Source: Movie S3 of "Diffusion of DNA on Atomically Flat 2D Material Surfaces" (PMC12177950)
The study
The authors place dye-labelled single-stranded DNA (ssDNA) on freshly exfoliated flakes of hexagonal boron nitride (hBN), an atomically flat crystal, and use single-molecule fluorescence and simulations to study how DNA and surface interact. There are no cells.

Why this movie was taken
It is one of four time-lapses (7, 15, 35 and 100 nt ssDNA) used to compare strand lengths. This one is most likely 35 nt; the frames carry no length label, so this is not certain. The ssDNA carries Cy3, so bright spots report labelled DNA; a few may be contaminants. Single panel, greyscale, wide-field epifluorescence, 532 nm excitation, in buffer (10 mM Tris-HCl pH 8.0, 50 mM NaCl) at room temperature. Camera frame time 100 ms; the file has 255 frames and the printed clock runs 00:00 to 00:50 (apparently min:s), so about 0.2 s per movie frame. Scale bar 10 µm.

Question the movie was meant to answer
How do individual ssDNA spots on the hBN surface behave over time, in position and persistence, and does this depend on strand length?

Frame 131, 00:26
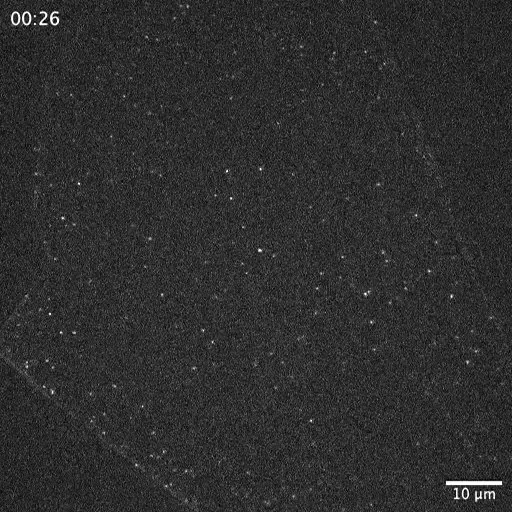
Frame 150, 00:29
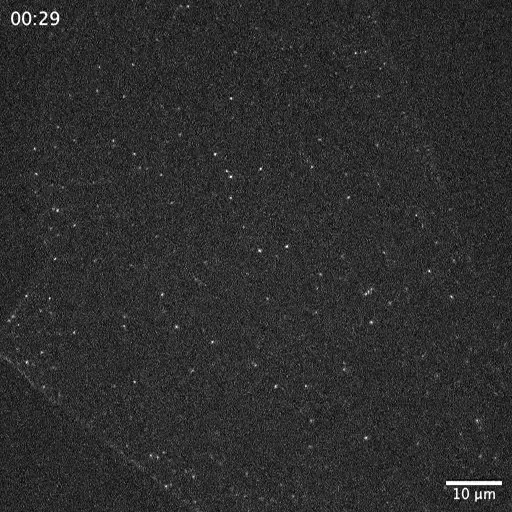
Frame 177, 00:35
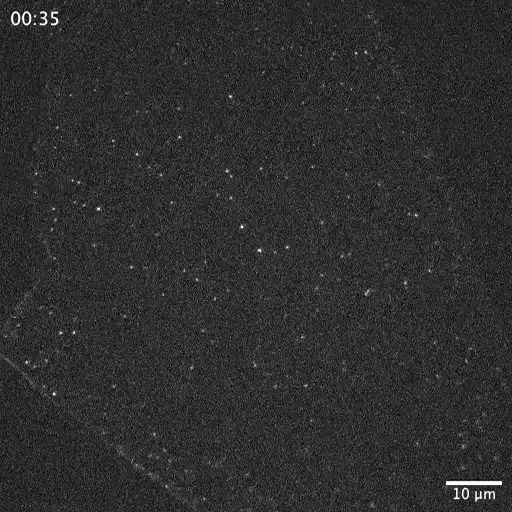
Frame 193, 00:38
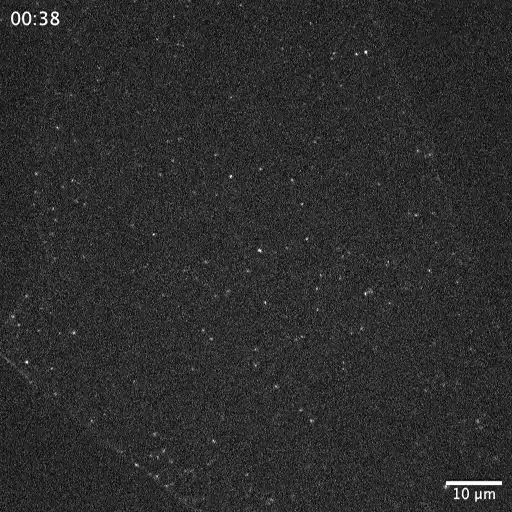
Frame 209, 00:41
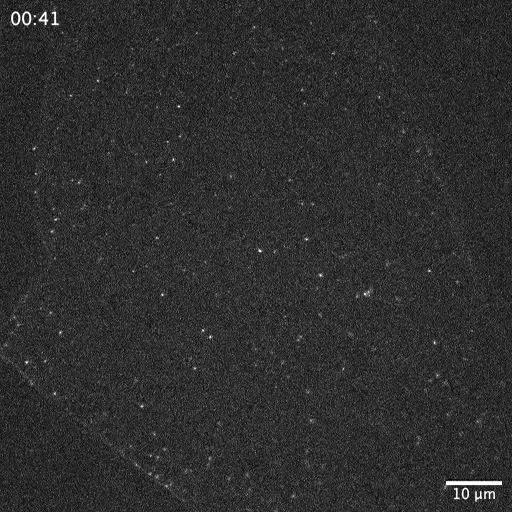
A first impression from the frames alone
A strand creeps slowly toward a fixed neighbour along the line joining them. The lower member becomes evident around frame 131. Read by eye, its distance from the fixed upper member falls from roughly 2.7 µm to about 1.8 µm by frames 204-209, then hardly changes. The partner is a local reference, so stage drift does not explain it. Note 14 reports only a 0.3 µm creep, so the longer, mostly one-way approach is new. Motion along a shared step, with the partner held at a kink or defect on it, would give this. One slow diffusing strand can look directed by chance.

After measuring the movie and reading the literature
DNA strand wanders along a straight crystal direction
One DNA spot moves about 2 µm nearer to a parked neighbour, but along a straight crystal direction that passes 0.6 µm to the side of it, and moving strands in four movies head toward parked ones no more often than chance.

What speaks against the finding comes first. The strand does not move along the line joining it to its neighbour. It keeps to a straight path at 65°, with 24 nm of sideways scatter, and that path passes the neighbour at 0.63 µm. While nearing this neighbour it leaves another fixed spot behind it (cosines +0.98 and -0.89). About a third of its motion is away. A pairing picked by eye can therefore look like an approach.

The movement itself is real. The separation falls from 3.8 µm at frame 36 to 1.8 µm at frame 206 and then holds, while the neighbour stays within 15 nm and 23 fixed spots drift under 0.03 pixel. From about frame 86 the trace is continuous. Before that it is too dim to resolve for about ten frames and skips 0.2 µm, so that it is one strand from frame 1 is an inference.

Direction is not established. Net travel is 1.8 times the diffusive expectation, p 0.02-0.09 by binning. It ranks fourth of 28 long mobile tracks, where chance gives 1.6 to 3.7 as extreme. The mean-square displacement does steepen at lags of 4-16 s, which leaves weak persistence open. Approach toward fixed spots exceeds chance in 0 of 4 DNA movies; in this one 23 of 79 tracks head within 25° of a fixed spot, against 21.4 expected. That test would miss an effect limited to one strand in ten.

The best account is undirected stop-and-go diffusion on a straight crystal direction. In this movie 34 of 45 linear interior tracks lie within 10° of one set of directions 60° apart, the set that holds this path and two flake edges. Isotropic walks simulated 4000 times never gave so straight a track. Alignment is clear in S3 and S2, marginal in S4 and absent in S1. The ribbon movie gave 1 linear track in 31, and the buffer movie is too empty to be a strong control. That the line is a step edge is untested.

The source paper already reports this kind of motion: linear diffusion along a straight line (Fig. 2d), with a step simulation in Fig. S4. It does not treat this pair. The late doubling in brightness remains unresolved; the paper links brightness to speed through blur, and dye photophysics or a second label would also fit. Alignment to only one lattice family might be new, but S2 and S3 could be one crystal.

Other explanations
1. Attraction or directed creep to the partner: 0.03. For: separation falls 2.0 µm, then stalls. Against: 0.63 µm miss; S3 headings 23 of 79, random 21.4; 1.8 µm exceeds molecular reach (inference). Limit: the mean-cosine test in S3 has 90% power only if 30% of tracks were attracted, 59% at 20%, 21% at 10%, so a rare effect is not excluded.
2. Partner pinned on the same straight step: 0.05. The offset is about 25 times the scatter; only a bent step rescues it.
3. Several fixed emitters, or two strands in turn: 0.12. For: plateaus near +0.8, -0.1 and -1.0 µm, and the gap at +0.3 to +0.5. Against: -0.9 to -0.3 µm is occupied (12, 12, 4 fits per 0.2 µm bin). Emitter hopping on hBN is known in organic solvents.
4. Drift or focus: excluded for motion; fixed-spot sigma rises 0.84 to 0.93 px, so focus explains part of the late widening.
5. Late brightening: the paper says apparent brightness depends on speed through motion blur; this fits dim moving phases but not clearly a doubled integrated flux. Second label or dye photophysics also fit; no clean single step seen. Unresolved.
6. Flow: mean net vector 0.11 µm: 0.03.

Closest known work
Nearest: PMC12177950 (source, opened): linear ssDNA diffusion along steps with stalls. Same phenomenon. What is left: this individual pair, the negative approach test, and the unproven one-family alignment.
PMC13195644 (opened, selected passages): blinking and brightness of ATTO647N-ssDNA on hBN attributed to traps; relevant to brightness only; no linear tracks in the passages read.
PMC10533396 (opened, selected passages): hopping emitters on hBN in organic solvents, trapping and random walks; different chemistry; no lattice-aligned lines in the passages read.
PMC4525374 (abstract only): simulated molecule confined to one dimension on graphene nanoroads.

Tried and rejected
Stage drift. Duplicate frames. Partner on the path line (0.63 µm off). Third spot on the path line (0.57-1.07 µm off). Approach bias by nearest neighbour (it scored this track as moving away) and by all neighbours. Global flow. Excess persistence of long tracks: rms drift score 1.36, 1.33, 0.81, 1.05 in S3, S4, S2, S1 against a 2D null of about 1.45; not in excess. S2 and S3 as the same field: cross-correlation 0.07, no match beyond the other movies, so same field not supported and same crystal untested. Isolated deviations in the nearest-neighbour test: S2 toward 22.9%, S1 and S4 away 22% against 13.9% expected; not supported by the all-neighbour test.

